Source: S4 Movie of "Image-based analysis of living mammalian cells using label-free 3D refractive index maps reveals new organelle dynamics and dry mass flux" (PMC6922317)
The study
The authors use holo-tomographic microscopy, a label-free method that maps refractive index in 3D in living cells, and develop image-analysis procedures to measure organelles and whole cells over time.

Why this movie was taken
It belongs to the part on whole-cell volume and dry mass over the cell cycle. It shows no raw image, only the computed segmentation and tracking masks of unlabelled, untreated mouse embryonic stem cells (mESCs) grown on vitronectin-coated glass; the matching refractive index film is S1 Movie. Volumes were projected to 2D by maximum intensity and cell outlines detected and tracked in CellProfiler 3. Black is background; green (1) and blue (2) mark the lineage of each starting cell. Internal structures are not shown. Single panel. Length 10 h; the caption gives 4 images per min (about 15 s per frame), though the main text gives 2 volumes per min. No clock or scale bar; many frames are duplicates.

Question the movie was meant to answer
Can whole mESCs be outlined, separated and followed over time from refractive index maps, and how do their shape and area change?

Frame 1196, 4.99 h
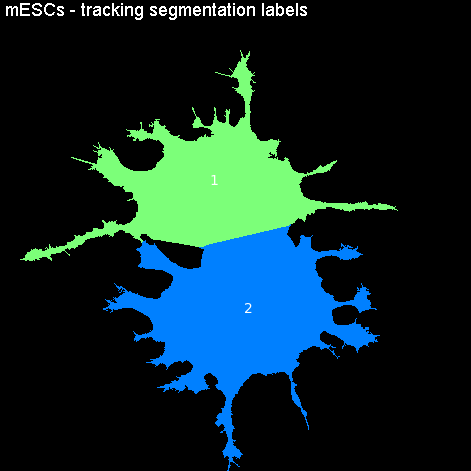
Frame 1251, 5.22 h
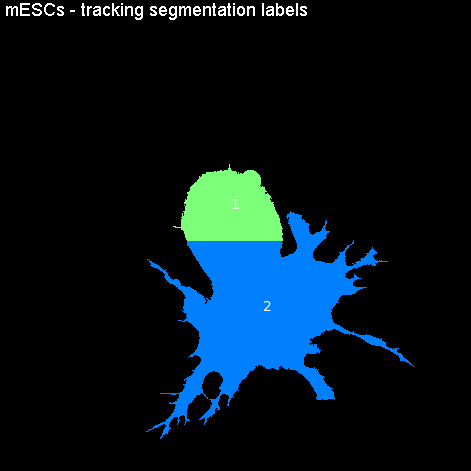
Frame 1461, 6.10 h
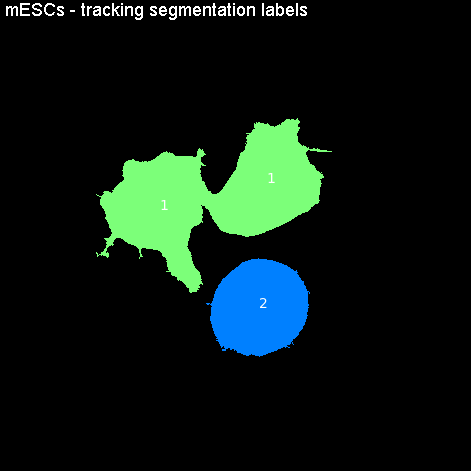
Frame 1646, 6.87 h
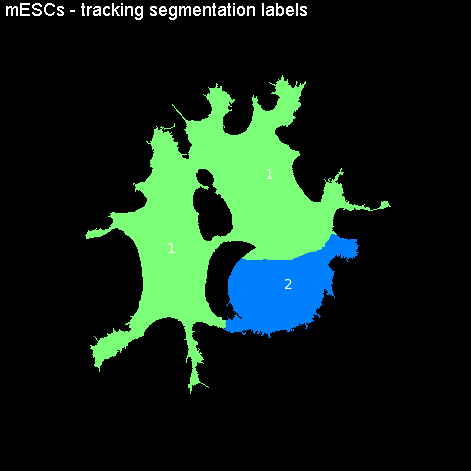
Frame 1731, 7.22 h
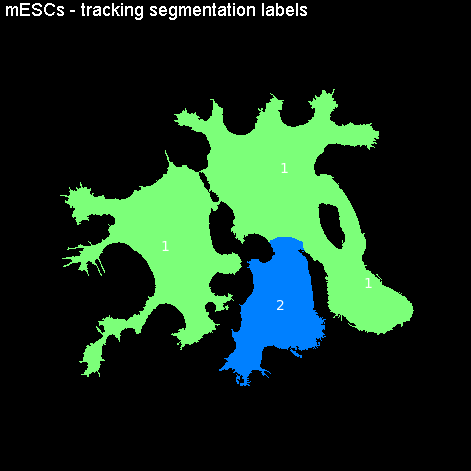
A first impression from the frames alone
One of two neighbouring stem cells spends about twice as long in mitosis as the other and probably divides upright. Seen: cell 1 rounds by 5.10 h and is two daughters by 5.88 h. Cell 2 rounds by 5.37 h, stays circular at 5.43-6.28 h, and shows no clean furrow before its outline breaks up at about 7.1 h. From the earlier notes on the refractive index film: its nuclear outline is lost at about 5.30 h, and its chromosomes form an end-on rosette. Known: the spindle checkpoint delays anaphase until kinetochores attach. Inference: slow chromosome capture, a tilted spindle held upright, lateral crowding, or light stress. The same field supplies a normal-length mitosis as an internal comparison, but there is only one cell of each kind.

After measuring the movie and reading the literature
Neighbour stem cell lingers in mitosis, divides upright
In one pair of touching mouse stem cells, one separated its chromosomes sideways about 46 minutes after its nucleus broke down, while the other took about 103 minutes and then very probably divided steeply upwards; the cause is untested, and a link between tilted spindles and slow mitosis is already known in HeLa cells.

What is missing comes first: only projections are published, so plate tilt cannot be measured, checkpoint and light dose are untested, and there is one slow cell and one faster cell in one field.

In the masks, cell 1 rounds at 5.08 h and elongates at 5.86 h, while cell 2 rounds at about 5.33 h and shows no furrow before shrinking near 7.0 h. The matching refractive index film carries a clock. There, cell 1 loses its nucleoli at about 5:03 and separates its chromosomes side by side by 5:50:15, about 46 minutes later. Cell 2 loses its nucleoli at about 5:16 and changes abruptly between 6:58:30 and 6:59:30, about 103 minutes later. "About twice as long" holds for 1 of 2 cells.

An upright division is well supported but not measured. Cell 2 makes no in-plane pair; its projected area falls to 4,415 px by frame 385, though it had already been declining slowly; then a blurred body sharpens into a second cell beside it within about 10 minutes. The masks colour this daughter as the wrong lineage until 7.48 h.

A test run after my first draft narrows the claim. A face-on chromosome ring is measurable in cell 2 only until about 6:13. After that the score collapses, and the plate looks tilted or off-centre, although radial arms remain visible to the eye until 6:58. Cell 1 also scored as a ring for a few minutes, yet divided in the plane. So a ring does not by itself foretell an upright division, and cell 2's spindle was probably not held upright throughout. A hidden earlier separation at about 6:15 is unlikely, because the cell keeps its size for another 35-40 minutes, but it is not excluded.

The cause is open. Much of the wait follows the first ring, so a few badly attached chromosomes are plausible; plain cell-to-cell spread fits as well. Crowding comes late, and both cells had the same light.

The paper plots the difference without remark: Fig 6c brackets about 85 and 130 minutes from rounding. Fig 5, Fig 7, S8 and S10 add nothing on duration or axis. In print, tilted spindles and Mad2-dependent slow mitosis are already linked in HeLa cells, while stem cells at colony edges show no timing difference. This is one example of a known kind, and a useful warning about lineage masks made from projections.

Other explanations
1. Timing is a segmentation artefact: excluded by the raw film; true only for the colour of the third body. 0.02. 
2. Earlier, hidden vertical anaphase at about 6:15-6:20, when the ring score falls: not excluded by that measurement. Against it: area stays about 6,400-7,950 px for another 35-40 min, radial arms remain by eye to 381, and cell 1 furrowed within about 2-3 min of anaphase. 0.08. 
3. Ordinary cell-to-cell spread in mitosis length, unrelated to tilt: fully compatible with 1 against 1; 0.45, overlapping with a chance attachment error. 
4. Tilt or adhesion geometry raising checkpoint signalling, as in HeLa microwells (PMC3688943): compatible; against it, ESCs at colony edges with mobile spindles show no timing difference (PMC8349555), and cell 1 also looked ring-like briefly yet was not slow. 0.2. 
5. Lateral crowding: cell 1's daughters spread round cell 2 from about 6.1 h, after cell 2 had already exceeded or reached cell 1's duration; could only lengthen the delay. It could also have caused the later plate wobble. 0.1. 
6. Light stress: same exposure (0.2 mW/mm2), one slow cell of two; no dose test. 0.1. 
7. Tilt is a result of the long wait: the first ring at 306 is early, against this, but since the spindle seems to have moved later, the final axis may have been set late. 0.2.

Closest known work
Nearest, opened: PMC3688943: HeLa cells in circular microwells have more tilted spindles and slower chromosome alignment through Mad2-dependent checkpoint activity; breakdown to anaphase about 58 min in square wells, not different from 2D, so 46 min here is ordinary. Left as new: one mESC on flat vitronectin, a longer delay (about 57 min), mostly after a ring is first recognisable; no mechanism. The same paper cites work with tilt but no delay. 
Opened: PMC8349555: ESC colonies; edge spindles more mobile, no difference in breakdown-to-anaphase time; speaks against orientation setting the timing. 
Opened: PMC4696517: confined cells fail to orient spindles parallel to the substrate; passages read do not tie this to duration. 
Abstracts only: PMC11296703, PMC4323648, PMC4169663, PMC6959978: checkpoint delay without centrosomes; integrin-linked spindle angle; misorientation review; telophase correction of oblique divisions.

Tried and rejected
Continuous end-on ring to frame 381, stated in my first draft: not supported by measurement after about frame 340; kept only as an eye reading of radial arms. Ring shape as proof of upright axis: rejected, since cell 1 is ring-like at 303-306 and divides in the plane. Splice or clock gap: none. Repeat in S5: clips end before anaphase; one bright round cell at the edge of clip 2 persists about 1.7 h undivided, mitotic or dying unknown. Threshold areas before frame 366 in a check merge the two cells; replaced by the watershed split in a check, which itself drops satellite lobes after 386.

